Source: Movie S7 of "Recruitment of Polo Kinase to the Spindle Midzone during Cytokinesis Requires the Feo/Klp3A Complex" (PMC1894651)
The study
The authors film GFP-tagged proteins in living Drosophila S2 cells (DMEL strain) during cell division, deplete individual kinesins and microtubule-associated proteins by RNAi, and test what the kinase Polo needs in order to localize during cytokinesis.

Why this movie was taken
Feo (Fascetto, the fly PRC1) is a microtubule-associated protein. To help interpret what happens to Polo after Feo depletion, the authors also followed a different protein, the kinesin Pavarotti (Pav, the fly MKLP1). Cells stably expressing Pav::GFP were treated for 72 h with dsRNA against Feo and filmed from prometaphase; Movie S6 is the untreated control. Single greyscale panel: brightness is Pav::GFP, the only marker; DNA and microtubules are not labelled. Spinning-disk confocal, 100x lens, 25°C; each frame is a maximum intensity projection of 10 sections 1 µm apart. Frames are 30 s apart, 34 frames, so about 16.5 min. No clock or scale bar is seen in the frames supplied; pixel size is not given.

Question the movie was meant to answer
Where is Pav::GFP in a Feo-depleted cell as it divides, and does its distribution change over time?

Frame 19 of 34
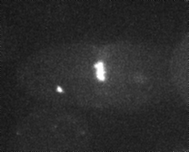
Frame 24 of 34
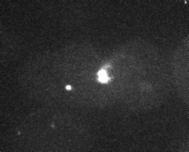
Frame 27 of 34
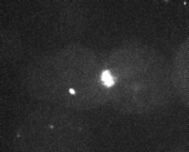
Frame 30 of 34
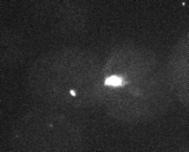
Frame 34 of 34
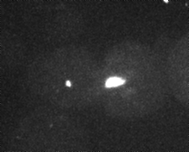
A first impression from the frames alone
The late midzone mass may pivot as one body about its furrow-facing end, rather than only reshape. Seen: the mass is transverse at frame 26. Its end far from the deep notch swings toward one daughter at frame 27, points obliquely into it at frames 28-29, lies along the spindle axis at frames 30-31, then tilts slightly further in the same sense by frames 32-34. The turn never reverses. The long dimension at frame 27 is similar to that at frames 30-32, and the other end stays close to the division plane. My notes favoured reshaping, but this ordered turn with one end retained suggests a cohesive bundle being rotated. Inference: one-sided ingression could press on the near end while microtubules pull the free end, so an asymmetric furrow plus weak Feo crosslinking would tip the central spindle over. The rounded shape at frame 28 could be an oblique view or real reshaping.

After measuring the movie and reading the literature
Late Pavarotti mass changes axis, probably by reshaping
In the one Feo-depleted fly cell filmed here, the bright clump of the motor protein Pavarotti at the waist changes within about two minutes from lying across the division axis to lying along it, mostly inside one daughter; its changing outline fits reshaping better than a stiff bar swinging on one end, but this could not be settled.

Two things limit everything below: there is one Feo-depleted Pavarotti cell, and the tests that would decide mechanism (depth, microtubules, membrane, a marked end) cannot be run on these data.

In that cell (1 of 1) the Pavarotti-loaded midzone does change axis at the end of division. At frame 26 it lies across the cell; by frame 30 it lies along it and has shifted into the right daughter. The angle runs 10, 23, 65, 68, 90 degrees and settles near 100, with noise of 2 degrees or less at threshold 180. The change appears at every threshold tried, and clipped signal is steady, so a pure display or focus artefact is unlikely.

Did a stiff bundle swing on its furrow-facing end? Three measurements say not in the image plane. First, that end would have travelled about 14 pixels while the free end travelled 19, in a mass 17-20 pixels long; the fitted pivot falls beside the mass. Second, the mass rounds midway, aspect 1.58, 1.54, 1.24, 1.26, 1.64, whereas frame 26 rotated digitally stays at 1.55-1.62. Third, the whole mass lengthens along the cell axis while narrowing across it, with almost no diagonal phase.

Against this, the bright core is oblique in frames 27-29, turning improves the fit from frame 27 to 28, and area is nearly constant. Some tilting, perhaps out of plane, remains possible. Nor is the movement one-way overall: the core had tilted 29 degrees at frame 22 and returned by frame 25.

Reshaping is the better account: late in ingression the midzone narrows and Pavarotti extends along the axis, chiefly on one side. That weak crosslinking without Feo permits this is inference. A control Polo movie shows a transverse band replaced by axial signal, though for a different protein. The single Pavarotti control swings about 40 degrees as it compacts, then ends nearly round.

The source paper already prints this cell's before and after: Figure 3A at 11:00 and 13:00. Its text reads the later state as less compact Pavarotti, probably from a disorganised central spindle, without mentioning a turn or one-sidedness. In worms, loss of the Feo relative lets the central spindle break and centralspindlin broaden under pulling, a related weakness but not a turn. What is left as new is only the frame-by-frame course in one cell. Unsaturated three-dimensional imaging with tubulin, membrane and a marked end would decide it.

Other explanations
(a) Tilt of a cohesive plate or bundle in three dimensions with displacement into one daughter: about 22%. For: ordered core angle, 31-42 degrees in the largest step, near-constant area; an edge-on disc tilted out of plane would look rounder and wider. Against: the whole mass lacks the diagonal phase; both ends move. Needed test, z-stacks: not available. (b) Rigid in-plane pivot about the furrow-facing end, as claimed: about 5%. For: the left end lies near the division plane. Against: aspect, width and spread change far beyond noise; pivot is beside the mass. Needed test, a marked end: not available. (c) Merging or loss of several bundles at different depths: about 7%. For: a faint spur on the furrow side joins or fades in frames 22-26. Against: clipped signal is flat. (d) Pure saturation, drift or focus artefact: about 1%. The axis change appears at thresholds 80-230, and the daughter boundary moves only a few pixels. The one-sided-furrow cause needs many cells; the outer waist measure was flat at 67-76 px because of blur, so it neither supports nor refutes it.

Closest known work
Nearest: PMC1894651 (source, opened): same cell; less compact Pav after ingression, axis change visible in Figure 3A. What is left as new is only the frame-by-frame description of how the axis changes, in one cell. It cites an earlier fixed-cell study (its reference 13, not opened) where Pav in feo RNAi cells is normal in late anaphase and diffuse in late telophase. PMC4557309 (opened): in worm embryos lacking SPD-1/PRC1 the central spindle breaks under pulling and centralspindlin broadens, then is lost; same weak midzone under force, but rupture and not an axis change. PMC5715026 (opened): IFT88 depletion gives a disorganised central spindle and one-sided furrowing in mammalian cells; no midzone turning in the passages read. PMC4949487 (opened): adhesion alters furrow symmetry and tilts the whole anaphase spindle by about 5-10 degrees; different structure and size. PMC6398982 (not opened; abstract opening only): cytokinesis regulators track microtubule plus ends in Drosophila cells.

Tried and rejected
Rigid registration of frame 26 onto frames 28-34: best residual 0.22-0.26 (0.24-0.29 for the claimed direction), against 0.13-0.21 for adjacent frames. It beats translation alone (0.31-0.53), as expected for any elongated shape that changes axis, and cannot tell the ends apart. Notch depth from the outer outline failed because of blur. Natural rotation in S6 as a positive control was small and mixed with plate shortening, so a digitally rotated frame was used. Polo movies S4 and S5 have no compact plate to compare. Could not be run: depth, tubulin, membrane, marked ends, further Feo-depleted Pav cells.

